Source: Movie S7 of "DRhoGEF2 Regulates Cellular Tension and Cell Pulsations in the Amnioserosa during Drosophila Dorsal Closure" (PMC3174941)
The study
The amnioserosa is a single layer of polygonal cells covering the dorsal side of the Drosophila embryo until the lateral epidermis closes over it (dorsal closure). The authors reduce or raise DRhoGEF2, an upstream regulator of Rho signalling, in living embryos and examine the shape, mechanics and actomyosin of amnioserosa cells.

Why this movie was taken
It is the wild-type reference for movies of embryos with altered DRhoGEF2. The embryo is at an early stage of dorsal closure and carries the c381-Gal4 amnioserosa driver with no UAS transgene listed. Green is DE-cadherin-GFP (ubiquitous promoter), marking cell outlines at the junctions; red is Sqh-mCherry, reporting myosin II. Single panel, live confocal imaging, probably projected Z-sections (the paper's default). Frames are 5 s apart, with a printed clock from 0 to 1245 s (about 21 min). No scale bar is visible in the frames supplied; scale and embryo orientation are not stated.

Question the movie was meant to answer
How is myosin II distributed in wild-type amnioserosa cells over time, and is there any relation between it and the shape or apical area of the cells?

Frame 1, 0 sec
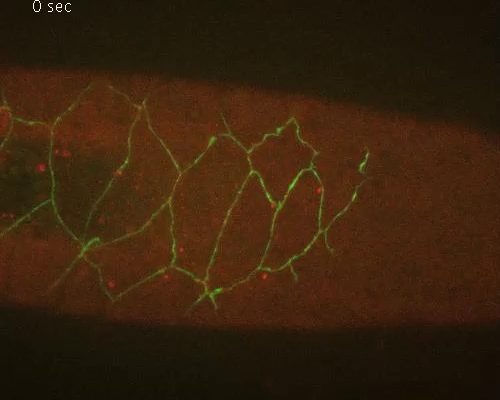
The amnioserosa is a single sheet of large, flat cells joined by adherens junctions, and it helps draw the lateral epidermis over the back of the embryo. In other studies of this tissue, actomyosin assembles in pulses across the medial apical cortex, and apical area falls as it does (PMC4656187). Rho signalling, which DRhoGEF2 can promote, activates Rho kinase, which phosphorylates the myosin light chain (Sqh). Each network pulls on the junctions and shrinks the apex, then disperses so that the cell relaxes, and net area loss comes later as closure advances. This wild-type embryo sets the baseline: does myosin come and go inside cells, and does apical area follow?

At this moment the cells are broad and still cover a wide surface, as expected early in closure. DE-cadherin outlines irregular polygons, several of them elongated. Some junctions run nearly straight while others bow or zigzag, especially around the smaller cells near one end of the visible sheet, so tension is probably uneven or some membrane is slack. Myosin is mostly diffuse, with scattered compact spots. Junctional myosin cannot be judged, because the movie file spreads bright cadherin lines into every channel. No cell shows an obvious medial network; the spots are too small and isolated to count as one, and could be small foci or aggregates. One frame cannot tell whether any cell is contracting or relaxing.

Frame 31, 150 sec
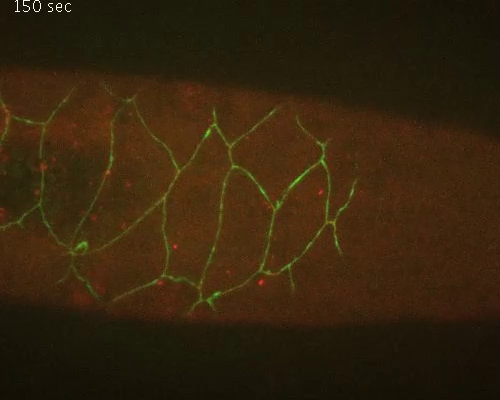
Several amnioserosa cells now relax together. The small cell with zigzag junctions and a pointed lower end opens most: it widens by more than a third and its outer junctions pull nearly straight, with much of the straightening between about 50 and 75 s. This supports the idea that those junctions were slack, probably left so by an earlier contraction. The two cells below it, one elongated and one with an arched top, also enlarge by roughly a sixth to a fifth. The large mid-sheet cell beside it narrows at its upper end but loses only a few per cent of its area, so these neighbours do not supply the space. The pointed cell's outermost corner is no longer resolved, so its full area cannot be read.

At the nearby lateral margin, myosin gathers faintly by 50 s, forms a bright cluster at 75 s, then spreads and fades by 150 s, while the adjacent vertex shifts toward that site. That rise and fall fits a brief actomyosin contraction stretching its neighbour, but the contracting cell's outline is too incomplete to prove it lost area. By contrast, several compact Sqh spots persist throughout, so they are more likely stable aggregates than contractile pulses.

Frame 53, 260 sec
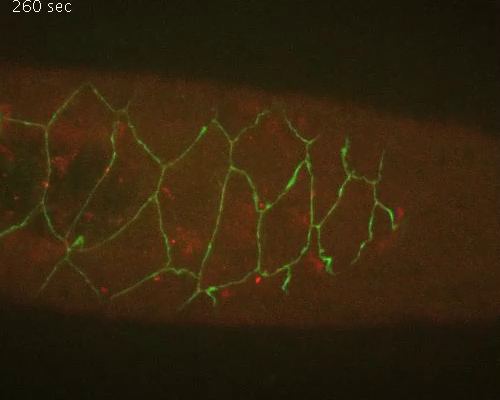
The amnioserosa cells now assemble medial apical myosin, and the pointed cell that had broadened shrinks again, so its stretch was half of an oscillation. Its width is nearly steady until about 205 s, then narrows; both corners facing away from the large mid-sheet cell move inward, and its outer junction becomes wavy as Sqh appears nearby. The elongated cell below it loses about a sixth of its area over the same minute, so these two contract together rather than exchange space. The large mid-sheet cell, in contrast, keeps its width and has only begun to shrink.

By 240 to 260 s, diffuse Sqh patches lie away from the junctions in several cells, probably newly assembled actomyosin. One cell farther along the sheet narrows at its upper half while myosin collects near that end. At the lower margin, a straight junction crumples beside a growing patch, suggesting slack membrane beside a local contraction.

More cells come into view at the sheet's end from about 170 s, so a focus shift may exaggerate the myosin rise, but it would not explain the narrowing.

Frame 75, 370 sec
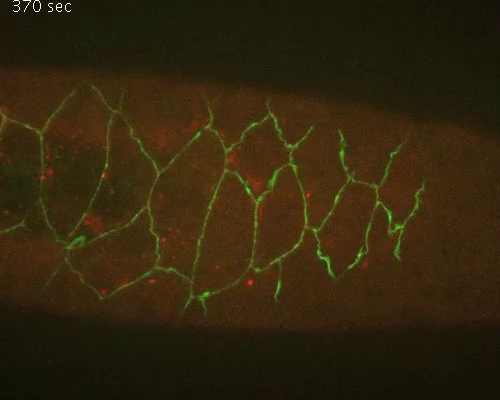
Medial myosin pulses now rise and fade in neighbouring amnioserosa cells, each lasting about one to two minutes and overlapping in time. In the large mid-sheet cell, the diffuse Sqh patch condenses by 295 to 315 s, drifts toward one side junction and is almost gone by 370 s. Its lower junction then straightens, as expected if the network pulls in and lets go, although its overall width changes little.

The pointed cell shows the clearer link. It loses about a third of its area between 260 and 355 s. Sqh climbs while it shrinks, reaching half its peak by 300 s, when most of that loss is done, then condenses near its corners and lower tip and peaks around 345 s, about 10 s before the smallest area. Its tip moves inward while the cell stays narrow. Shrinkage is thus fastest while the network is still gathering, and part of the peak brightness may come from compaction.

The elongated, mid-sheet, arch-topped and pointed cells reach their smallest areas between about 285 and 355 s, so this round is nearly shared.

At the lower margin, crumpled junctions extend as adjacent patches vanish, supporting the earlier slack-membrane reading. Bright compact spots still persist, unlike the pulses.

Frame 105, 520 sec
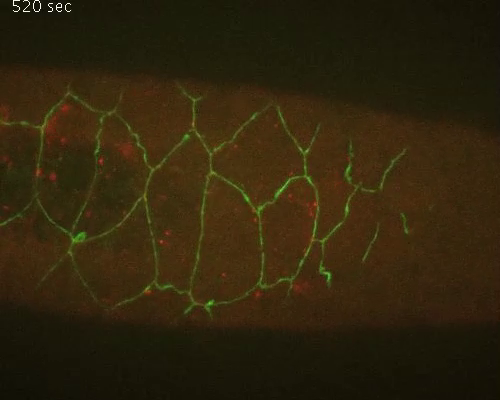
Amnioserosa cells hand contraction along the sheet: cells that have just pulsed relax while others take over. The pointed cell loses its Sqh clusters by about 420 s and expands steadily to 520 s. It widens by more than a third, its area grows by about three quarters and its tip returns outward, so its earlier shrinkage was reversible. In the large mid-sheet cell beside it, a second diffuse patch rises in the upper half at 395 to 420 s and fades after 445 s. That cell's upper end narrows and its area falls by nearly a tenth to about 450 s, as a corner shared with the pointed cell shifts toward it, so its pull probably helps stretch the relaxing cell. It enlarges again once its patch is gone.

The clearest order comes farther along, in the outer of the two large cells beyond the mid-sheet cell. Medial Sqh spreads across its upper half by 445 s, then condenses toward an outer junction by 520 s. Its upper end narrows mainly between 445 and 495 s, and the junction it shares with the inner large cell buckles. That inner cell gathers its own patch from about 470 s, so the buckled junction lies between two pulling cells.

Outlines at the tapering end drop out of focus, so those cells cannot be judged.

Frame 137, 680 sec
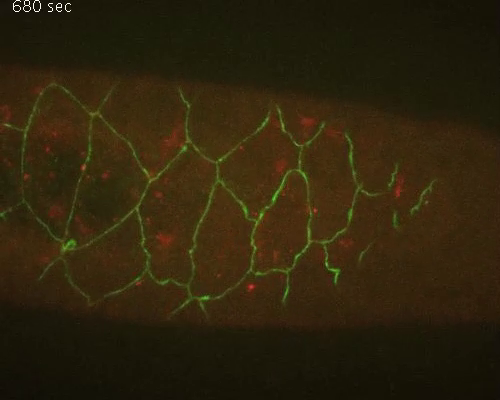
Neighbouring amnioserosa cells pulse in sequence, and the large mid-sheet cell completes a stretch-and-contract cycle. It holds only small Sqh spots while its area grows by about a fifth up to 605 s, so neighbours probably stretch it. It then shrinks back by 680 s as a medial myosin patch gathers in its lower half, brightest near 665 s, and its side junctions turn wavy.

The two cells toward the tapering end follow one another. In the arch-topped cell, Sqh gathers along its outer side junction from about 525 s and moves to the centre by 575 s, and its area falls by about a fifth between 495 and 625 s. In the elongated cell, Sqh spreads by 600 s and peaks near 620 s, while area falls by nearly a third by 640 s. Their shared junction, straight until 600 s, buckles progressively to 680 s while the patches thin, so some slack outlasts the pulses. The pointed cell bordering both loses about a fifth of its area between 575 and 650 s as its own Sqh rises. Again the fastest shrinkage comes slightly before the brightest myosin.

At the opposite end, the buckled junction between two recently active cells straightens by about 640 s after adjacent Sqh fades, and both cells are broader by 680 s: relaxation again.

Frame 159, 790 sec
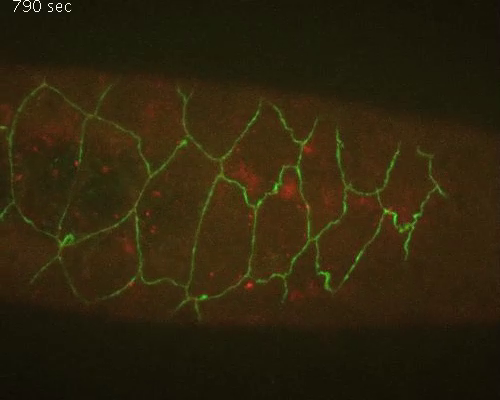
Amnioserosa cells in mid-sheet now swap phase: those that last pulsed let go while their neighbours start to pull. The large mid-sheet cell has largely dispersed its medial Sqh patch by about 715 s, then enlarges by nearly a fifth, and its wavy side junctions smooth out. The buckled junction between the two cells that pulsed in sequence also straightens by 790 s, so that slack was temporary.

In the arch-topped cell, one of that pair, a new medial patch appears at 735 to 755 s and condenses under the arch by 790 s. The arch squares off and kinks only then, while the cell's area barely changes, so the contraction is local and follows visible myosin. The pointed cell above it behaves similarly. Its lower tip holds its depth until about 750 s, even as one small patch comes and goes, then retracts while a strong new patch builds from about 770 s. Its area falls by nearly a tenth over those 40 s, so myosin assembly and shrinkage proceed together.

At the opposite end, a large cell broadens toward a patch that flares beyond it around 735 s, probably stretched by that neighbour.

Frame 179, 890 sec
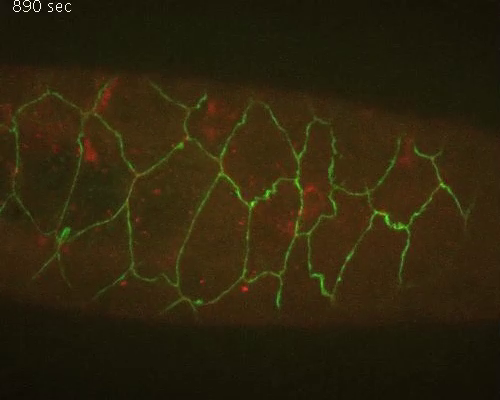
Medial contraction now passes from the arch-topped and pointed amnioserosa cells into the narrow cell beside them. In the first two, the earlier patches run down differently: the arch cell's disperses by about 825 s and its arch opens into a sloping, still wavy junction, while the pointed cell's condenses against its lower junction and fades by 875 s. The pointed cell is smallest near 830 s and regains over a tenth of its area by 885 s. In the narrow cell, diffuse Sqh gathers at 805 to 825 s and condenses through 855 s. Its middle narrows by about a quarter, mostly after 825 s, its upper end shrinks throughout the build-up, and its far side junction crumples.

At the opposite end, two adjoining cells concentrate Sqh in their upper halves and narrow. The large mid-sheet cell next to them, holding only small spots, enlarges by about a tenth to 850 s, probably stretched by them, then begins to shrink.

By 875 s the arch cell gathers fresh Sqh lower down, beside a side junction, and its area is already falling, so successive networks can assemble in different parts of one apex.

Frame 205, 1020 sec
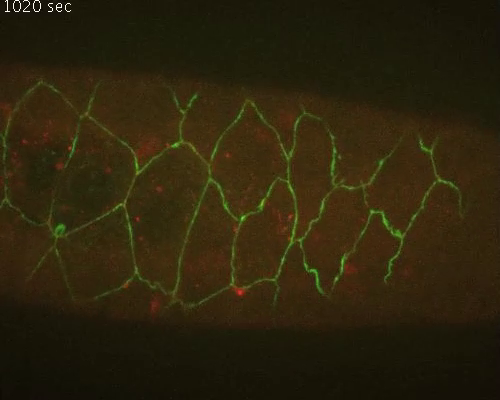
Several cells of the mid-sheet amnioserosa now relax, and pulling passes to cells around them. The narrow cell's medial Sqh fades by about 975 s; its crumpled far junction smooths and its upper end widens, although its lower end becomes still more pinched. The arch cell's fresh network peaks at about 910 to 925 s, breaks into small clusters and thins. Its area is smallest near 930 s and recovers by roughly a fifth by 1020 s as the zigzag top straightens, so release follows the myosin loss within seconds. The large mid-sheet cell makes a shallower pulse: a patch in its lower part fades after about 930 s, and area falls by about an eighth to 945 s before recovering.

The elongated cell between these two shrinks by nearly a quarter from about 920 to 1020 s with only faint Sqh in its lower half, so it may be pulling weakly or yielding to its expanding neighbours.

At the upper margin, a patch condenses against a corner and fades as another rises across a junction, peaking around 975 to 1000 s. The large cell on the far side of this second patch, its own Sqh patch gone by 935 s, bulges toward it, combining relaxation with probable stretching. Toward the tapering end, junctions turn wavy beside faint new patches.

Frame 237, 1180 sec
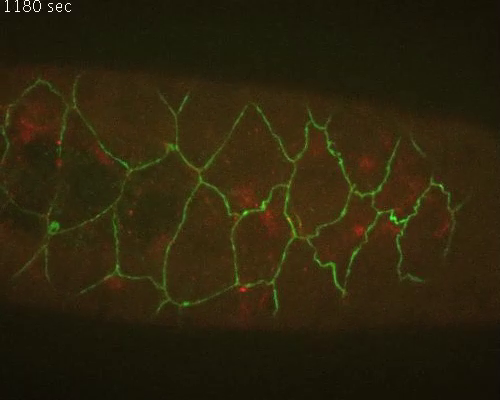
Amnioserosa cells around mid-sheet start a new round of pulses, while the quiet cells between them stretch. The elongated cell enlarges by more than a quarter with little Sqh, reversing its earlier narrowing. The pointed cell above the arch cell grows until about 1135 s, then shrinks as Sqh gathers along its lower junction. The arch cell rebuilds a medial network at 1125 to 1155 s, its top kinking as myosin brightens, and loses about a fifth of its area from 1090 to 1180 s, so one cell can pulse repeatedly. The large mid-sheet cell shrinks by about an eighth around a patch near its upper corner at about 1110 s.

The narrow cell divides the two behaviours within one apex: its upper end loses about a third of its width between 1085 and 1145 s beside a brief Sqh patch, while its middle widens by about a quarter and its lower end opens. The small cell beyond it, with a zigzag lower junction, loses about a third of its area from roughly 1095 s as Sqh appears and brightens to 1160 s, and probably pulls that end outward.

Toward the tapering end, patches on both sides of a junction accompany its tight crumpling by 1155 s; refocusing may exaggerate their brightness. At the opposite end, a large cell concentrates Sqh from 1125 s, its side junctions turn wavy and it narrows.

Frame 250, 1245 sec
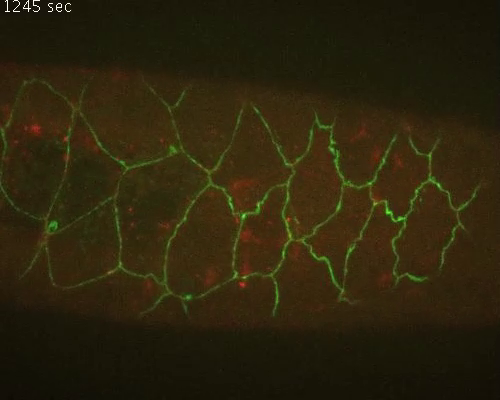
Contraction and release run side by side. The pointed and arch-topped amnioserosa cells keep contracting, with medial Sqh on both sides of their shared, kinked junction, and each loses a further seventh or so of its area after 1180 s. The elongated cell below gathers fresh Sqh near its lower end by 1225 to 1245 s and starts to shrink.

Other cells let go. In the small cell beyond the narrow cell, the compact Sqh patch spreads into a faint band by 1200 to 1210 s and is nearly gone by 1235 s, while its zigzag lower junction smooths and its area stops falling. The narrow cell above it, with little Sqh, loses about a tenth of its middle width, so it is probably yielding to neighbours.

At the opposite end, the outer large cell's diffuse patch shrinks to small foci, and the cell widens as its wavy side junction becomes a smooth curve. Its inner neighbour does the reverse: Sqh condenses against an upper junction near 1205 s and its area falls by about a fifth. The tightly crumpled junction toward the tapering end begins to unfold after its patches fade.

Nearby, two patches condense on either side of one junction around 1210 s, yet it stays nearly straight, perhaps because the pulls balance. Across the movie, medial myosin is transient and accompanies apical shrinkage, with neighbours adding to each cell's shape.

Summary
Amnioserosa cells behave as a mechanically linked sheet in which each apex contracts briefly and then relaxes. Myosin II gathers into medial apical patches, which probably pull on the junctions and then disperse, while junctions crumple and neighbours stretch. At 0 s the cells held mostly diffuse Sqh and compact spots. A brief marginal cluster appeared near 75 s, and medial patches spread through several cells by 240 to 260 s, although refocusing may exaggerate that rise. Individual pulses lasted roughly one to two minutes, and area cycles about four to six. The pointed cell roughly doubled in area between 355 and 575 s after an earlier contraction. The large mid-sheet cell grew to 605 s, shrank by about 710 s and grew again to 845 s. The arch-topped cell rebuilt its network repeatedly. Pulsing continued at 1245 s. Neighbours did not keep a fixed phase: the first full contraction (285 to 355 s) was nearly shared, later ones ran in sequence, and some alternated. In the four cells outlined throughout, mean area was no smaller in the last 400 s than in the first, so I see oscillation without net constriction.

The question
Yes, as a correlation. Wild-type myosin is dynamic: medial patches form, condense and vanish, alongside persistent spots (compare 0, 370, 680 and 1245 s). Junctional myosin cannot be read from this file. Area follows medial Sqh closely in those four cells: shrinkage is fastest about 20 to 30 s before Sqh peaks (mean correlation about 0.66, well above time-shifted controls), and area is smallest at or up to about 40 s after the peak. Other work also finds that myosin peaks generally precede area minima, with periods near 285 s in early closure (PMC4656187). The pointed cell's early narrowing near 300 s fits this lead. The coupling is not exclusive: the elongated cell lost nearly a quarter of its area from 920 to 1020 s with faint Sqh, and the arch cell held its area during a bright local patch near 780 s. Neighbours and patch position probably contribute. More cells are needed; causation is not tested.

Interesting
First, a DE-cadherin-rich hook at a meeting point of several cells looks like a small loop by about 300 to 600 s and persists, without closing, to 1245 s. It could be the tiny apex of a delaminating cell or a junctional fold. I am confident it persists, unsure what it is. Z-stacks with membrane and nuclear markers would tell.

Second, crumpled junctions often look richer in DE-cadherin and unfold after myosin fades. Along the one junction I could follow, between the pointed and arch cells, total cadherin stayed within about 15% of its mean while its shape changed, so excess length may be stored as folds. Other work reports that excess, ruffled junction is removed faster during closure (PMC6291457). Confidence is moderate, since focus shifts. Laser cuts of wavy and straight junctions would measure tension.

Third, compact Sqh spots outlast pulses; one stays near the same lower junctional corner throughout. Similar spots fill the reduced-DRhoGEF2 movie, where three measured cells varied by only about 2 to 6% in area against 8 to 20% here, so spots alone do not mean pulsing. They may be aggregates or a stable myosin pool. FRAP, an independent myosin tag and Rho kinase inhibition would distinguish these.

